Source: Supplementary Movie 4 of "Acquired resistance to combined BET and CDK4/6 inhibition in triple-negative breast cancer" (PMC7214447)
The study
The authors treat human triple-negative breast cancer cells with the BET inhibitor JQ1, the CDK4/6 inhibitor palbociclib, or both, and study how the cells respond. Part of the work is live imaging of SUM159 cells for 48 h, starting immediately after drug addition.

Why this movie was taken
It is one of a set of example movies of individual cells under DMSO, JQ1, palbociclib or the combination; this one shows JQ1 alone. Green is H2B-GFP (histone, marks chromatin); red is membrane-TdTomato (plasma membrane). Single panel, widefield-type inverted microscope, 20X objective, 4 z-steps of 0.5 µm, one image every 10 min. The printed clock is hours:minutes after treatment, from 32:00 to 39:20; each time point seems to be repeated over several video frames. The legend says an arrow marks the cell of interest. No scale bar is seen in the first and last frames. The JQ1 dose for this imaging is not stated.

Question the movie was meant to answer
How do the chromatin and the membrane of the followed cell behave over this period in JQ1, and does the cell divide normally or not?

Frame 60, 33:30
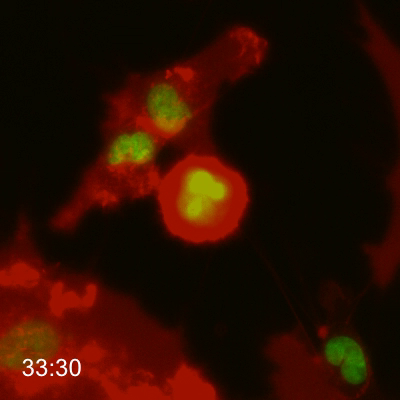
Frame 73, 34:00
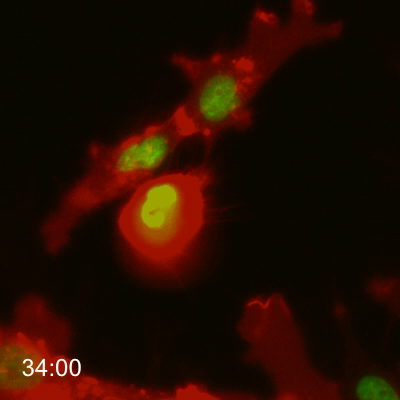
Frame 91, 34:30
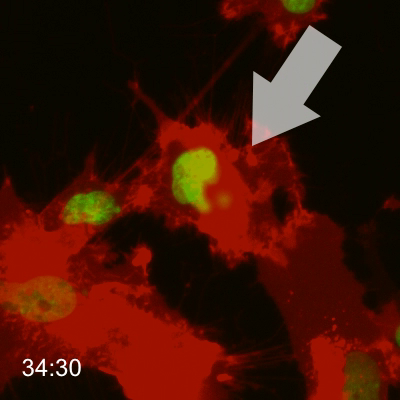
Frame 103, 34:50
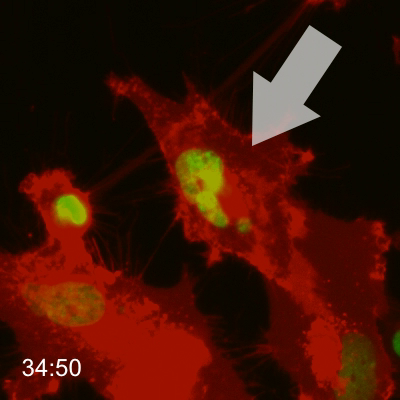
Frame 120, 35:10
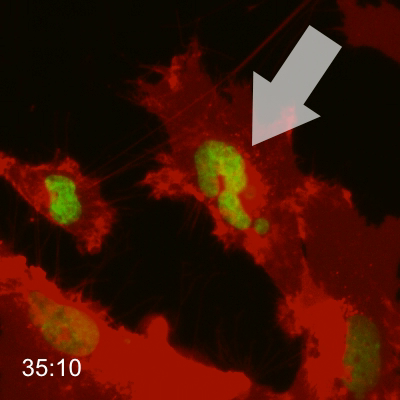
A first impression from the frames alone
C-shaped chromosomes may have surrounded a single spindle pole: a monopolar or collapsed spindle as the route to failed division. Seen: the condensed H2B goes from two unequal clumps (33:30) to an open horseshoe (33:50) and a C (34:20). No sustained bar or paired masses appear. The mouth of the C faces the thick, membrane-dense part of the cell at 34:20-34:30, and a dense membrane area still lies on that flank of the nucleus at 35:10-35:20. Known: chromosomes often form an arc or ring around unseparated poles, and Golgi membranes gather near centrosomes after mitosis. Inference: one unsplit or re-collapsed pole could explain the lack of a plate, the missing elongation and the single curved nucleus, more specifically than generic slippage. A tilted prometaphase ring gives the same outline, and TdTomato does not mark poles.

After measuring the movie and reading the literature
C-shaped chromosomes do not prove a one-poled spindle
One cancer cell on JQ1 gathered its chromosomes into a rough C and left mitosis without dividing, but two other drug-treated cells filmed in the same study made a clearer C and then pulled their chromosomes into two groups, so the shape alone cannot show that the spindle had only one pole.

The test that would settle this cannot be run: the movie has no marker for spindle poles or microtubules. What can be tested is whether a C of chromosomes is enough to infer one pole.

The followed cell (one cell) rounds at 33:00. Its chromatin becomes notched, shows two unequal clumps at 33:40, then a horseshoe and a C at 33:50-34:20. The cell remains round to 33:50, shows no furrow at any sampled time, and re-spreads about 70-80 min after rounding into a cell with a lobed nucleus and a micronucleus. Several details weaken the first account. The C is shallow: its solidity at 34:20 runs from 0.92 to 0.79 with threshold, while the Movie 2 C stays at 0.79-0.73. Blurred chromatin lies below the sharp mass at 33:10-33:40, and a faint body lies across the mouth later. The red channel is clipped over nearly all the mitotic cell, and after exit the angle between mouth and dense membrane depends on threshold, although at the lower threshold they agree at three of five time points.

The other movies give the useful comparison. Two of five contain a clear C, and in both the chromosomes later separated into two masses: Movie 2 (JQ1) and Movie 5 (JQ1+palbociclib). Movie 3 (palbociclib) shows an open ring, then two main groups. The DMSO cell shows a straight plate, and Movie 6 is too blurred. So a C does not imply a final monopole. These counts also limit the conclusion: all three cells were drug treated and ended abnormally, and a temporary monopole before separation is not excluded.

Timing is mixed evidence. Eg5 loss causes prolonged arrest, and exit with failed cytokinesis required BubR1 knockdown as well. JQ1 does lower BUB1B, TTK, AURKA and PLK1 mRNA in another triple-negative line, but JQ1-only spindles there looked typical.

The source paper already reports the outcome, citing this movie: delay, failure to complete mitosis, absent cytokinesis and micronuclei. Fig. 5f plots such cells; Fig. 5e does not print this one. Supplementary Figs 6 and 7 concern ploidy, with no live mitosis or poles.

My best reading, inferred, is failed mitosis from disordered prometaphase (about 50%). A regressed anaphase (20%), a monopole (20%) and a multipolar state (10%) remain open. What is left as new is only an untested mechanism.

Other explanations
1) Monopolar or collapsed spindle to the end, about 20%. For: no sampled elongation or sustained plate; a C; JQ1 lowers AURKA, PLK1, TTK and BUB1B mRNA in MDA-MB-231; Eg5 plus BubR1 knockdown gives cytokinesis failure and polyploidy in HeLa. Against: C also precedes separation (2 of 2 clear cases); the C here is the shallower one; chromatin lies across the mouth; exit in 70-80 min would also need a weak checkpoint; JQ1-only MDA-MB-231 spindles looked typical. 2) Tilted or brief anaphase that regressed, about 20%. For: two clumps at 33:40, one blurred; Movie 5 masses rejoined within 20 min and formed an arch later. Against: no elongation sampled; clumps unequal, although clipping and blur make areas unreliable. 3) Multipolar prometaphase, about 10%. For: three-part final nucleus; fragmented nuclei in Movies 2, 3 and 5. Against: no three-armed figure seen here. 4) Display artefact: excluded as the whole cause of the notch (seen at thresholds 120-150), but clipping and blur shape its depth and largely undermine the membrane part.

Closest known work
Nearest: PMC7214447 (opened), the source, same cell and same outcome; it makes no pole claim in the passages read. PMC5386699 (opened, passages): JQ1 in TNBC MDA-MB-231 lowers AURKA, PLK1, TTK, BUB1B mRNA, yet JQ1-only cells showed typical spindles (32 mitotic cells in its figure); other cell line and dose, and evidence against a JQ1 monopole. PMC4506520 (opened, passages): Eg5 plus BubR1 knockdown in HeLa gives cytokinesis failure and polyploidy; same proposed route, other trigger. PMC2719800 (opened, passages): most multipolar prometaphases in colorectal cancer cells become bipolar before anaphase; no JQ1. PMC12443052 (opened, one passage): BRD4 inhibits Aurora B; no hit for JQ1 or monopolar. PMC8394630, PMC5701047, PMC9066052: abstracts or openings only. Left as new: only the untested monopole idea for JQ1 in SUM159.

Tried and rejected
Membrane density as a stand-in for a pole: rejected, red clipped and angle threshold-dependent. First tracking pass jumped to a neighbour at f82-88; main-movie values come from checks. A check's thresholds differed between movies, so C depth was redone with one relative threshold; that made the Movie 4 C weaker than the Movie 2 C. In a check the Movie 1 seeds missed the cell, so its numbers are void; Movie 1 rests on a check (solidity 0.94-0.95, axis ratio 2.35-2.51 at f49-55) and a check. My first report called C or ring cells '3 of 5' and the outcome 'ordinary'; narrowed to 2 clear C plus 1 ring, all drug treated and abnormal. My statement that the supplement had no match was a failed word search; its relevant figure pages are now viewed. DNA content from H2B not attempted because green is clipped. Movie 5 outline failed at f493 and f505; f499 used. Notched sister nuclei at 32:30-32:50 not counted because their mitosis was not filmed.

